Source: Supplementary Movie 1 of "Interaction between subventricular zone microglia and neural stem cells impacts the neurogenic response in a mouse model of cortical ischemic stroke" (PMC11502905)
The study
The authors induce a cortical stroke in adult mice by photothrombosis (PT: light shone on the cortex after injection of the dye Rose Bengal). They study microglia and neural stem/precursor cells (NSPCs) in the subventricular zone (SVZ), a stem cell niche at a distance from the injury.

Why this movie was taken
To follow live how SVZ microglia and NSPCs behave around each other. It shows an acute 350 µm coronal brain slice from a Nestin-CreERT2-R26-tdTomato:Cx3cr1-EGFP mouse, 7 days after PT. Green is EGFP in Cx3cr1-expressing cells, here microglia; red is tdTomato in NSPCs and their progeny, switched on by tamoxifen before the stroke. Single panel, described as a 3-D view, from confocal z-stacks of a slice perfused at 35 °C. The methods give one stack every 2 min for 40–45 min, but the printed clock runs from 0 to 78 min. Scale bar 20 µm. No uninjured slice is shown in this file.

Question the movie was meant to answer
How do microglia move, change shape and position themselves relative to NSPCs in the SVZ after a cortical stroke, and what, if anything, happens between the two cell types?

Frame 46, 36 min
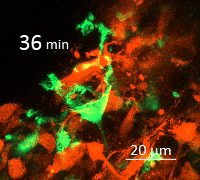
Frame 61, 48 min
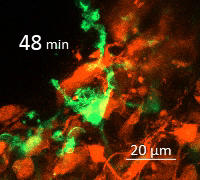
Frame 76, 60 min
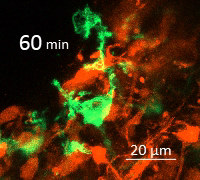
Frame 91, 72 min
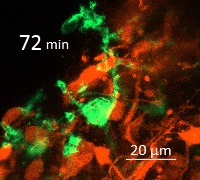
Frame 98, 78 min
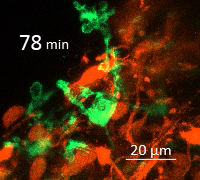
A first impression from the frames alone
A ring-shaped EGFP collar stays for about 26 min while every other cup or ruffle turns over within minutes. From 52-54 to 78 min an EGFP outline about 5 µm across, with tdTomato inside, stays at one site while the wrap beside it and the side arm above it are repeatedly rebuilt. Most other rings here open or collapse within about 2-6 min. This suggests a stabilised contact, perhaps an adhesive junction, a stalled phagocytic cup, or a collar round a neck of the NSPC where material could be nibbled. Purinergic somatic junctions between microglia and neurons are known elsewhere; whether this resembles them is a guess. It may also simply be the fixed base of the side arm bending round the cell.

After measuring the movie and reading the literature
A lasting hollow spot in a microglial branch
In one mouse brain slice a week after stroke, one small green ring at a branch point of an immune cell, lying over a neural precursor in projection, lasted at least 24 minutes while nearby branches were rebuilt; it may be a hollow or thin part of the immune cell rather than a collar, but this flat view cannot settle that.

What cannot be decided comes first. This is one ring on one microglia in one projected movie, with no control. Whether the ring closes over its lumen, touches the precursor, or holds tdTomato needs z-sections that the file does not contain.

The ring itself is real. After removing repeated frames (40 true time points), registering on the tdTomato cell and correcting for tdTomato's leak into the green display, an EGFP outline about 3.5 um across stays at one site from 54 to 78 min and is closed at 12 of 13 time points. It weakens at 70 min and shows two lumens at 60 min. Its pattern hardly changes over 22 min while the wrap beside it does.

It is not unique. Of 62 automatic hole tracks, 54 last 0-2 min, but a loop round a nearby tdTomato neck, a hole in the soma and an object at the lower right last 8-14 min, and the detector credits the target itself with only 10. The main trunk is equally stable. Stability therefore needs no special junction.

The site was an EGFP-rich branch point before the ring opened. Its lumen carries EGFP signal, unlike the adjacent neck loop. I tested whether blur explains this. Blur matched to the ring's own outer edge predicts a centre at 2-11% of the rim, at most 23% with a slightly too wide blur; the measured average is 34% (range 20-61%). At 78 min blur would suffice, and the highest ratios include the smallest lumens, so the support is moderate. A vacuole or a thin sheet within the branch node fits best, a gap between branches remains possible, and a cup seen from its closed side is not excluded. By eye, a cup at the branch tip seemed to move inward at 40-54 min; the ring score did not follow it at 40-50 min.

No evidence beyond duration and overlap supports an adhesive or purinergic junction; the paper reports P2ry12 back at homeostatic levels by day 7.

The paper describes a 'special phagocytotic pouch' and counts events, and its Supplementary Fig. 5b shows a 25 min montage without such a ring. The nearest known study found microglial cups lasting 6-9 min and phagosomes moving along processes in spinal cord slices (PMC7250868). What is left as new is small: a hollow structure resting at a branch node over a precursor, seen once. The original stacks, cut in XZ at 54-78 min, would settle it.

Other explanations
1. Fixed base of the arm: branches enclosing a gap in projection. About 0.25. For: a pre-existing node, the neck loop shows such loops form here, the right trunk is as stable, and blur could supply part of the lumen signal. Against: average lumen signal exceeds the blur prediction.
2. Collar or stalled cup round a protrusion of the tdT cell, with or without nibbling. About 0.12. For: fixed relative to the tdT cell. Against: no visible protrusion or constriction, lumen not EGFP-free; red saturation hides content. A cup seen from its closed side would also have EGFP in the lumen, so the lumen test does not exclude this.
3. Specialised adhesive or purinergic junction. About 0.05. For: duration and overlap only. Against: the paper reports P2ry12 back at homeostatic (low to absent) levels in SVZ microglia at day 7. No molecular test is possible here.
4. Display, drift or repeated-frame artefact. About 0.03. The ring survives deduplication, registration and colour correction.

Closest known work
Nearest: PMC7250868 (opened). Two-photon imaging of Cx3cr1-GFP microglia in adult spinal cord slices after nerve injury: cups last on average 8.5 min (injured side) or 5.6 min (control), a few parent processes retract very slowly, and phagosomes in processes move to the soma and accumulate. Same: reporter, slice, injury, quick cups alongside longer-lived compartments. Differs: spinal motoneurons. Left as new: only a hollow structure resting at a branch node over an NSPC for at least 24 min, seen once.
PMC9674339 (opened): zebrafish microglia form phagosomes at branch tips that travel to the soma; about 40% of cups abort. Differs: apoptotic neurons, membrane label; the travel step is not supported here by measurement.
PMC12782555 (opened): Cx3cr1-EGFP reactive microglia in slices of prion-infected mice envelop neurons for minutes to hours, reversibly. Same: long contact. Differs: soma scale.
PMC4553390 (opened): phagosome-like structures in zebrafish spinal microglia by 3-D rendering.
PMC8355319 (not opened; abstract): macropinosomes from ruffles. PMC7963485 and PMC5964317 (not opened; abstracts): microglial trogocytosis. Somatic purinergic junctions: only a reference seen in a check.

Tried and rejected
First two scripts failed on a missing module. Automatic hole detection fragments the target and links different holes in the wrap, so it gives only lower bounds. A tip cup moving into the node at 40-50 min was not supported by the ring score. Patch correlation is not specific: the right trunk is as stable. tdT content could not be tested because red is saturated. The neck-loop comparison alone was not matched for size and rim brightness in every frame, so a blur model was added; it supports signal in the lumen on average but not at every time point. The soma hole (58-68 min, reappearing 74-78) was rejected as the intended ring: it is not over the tdT cell and starts later.

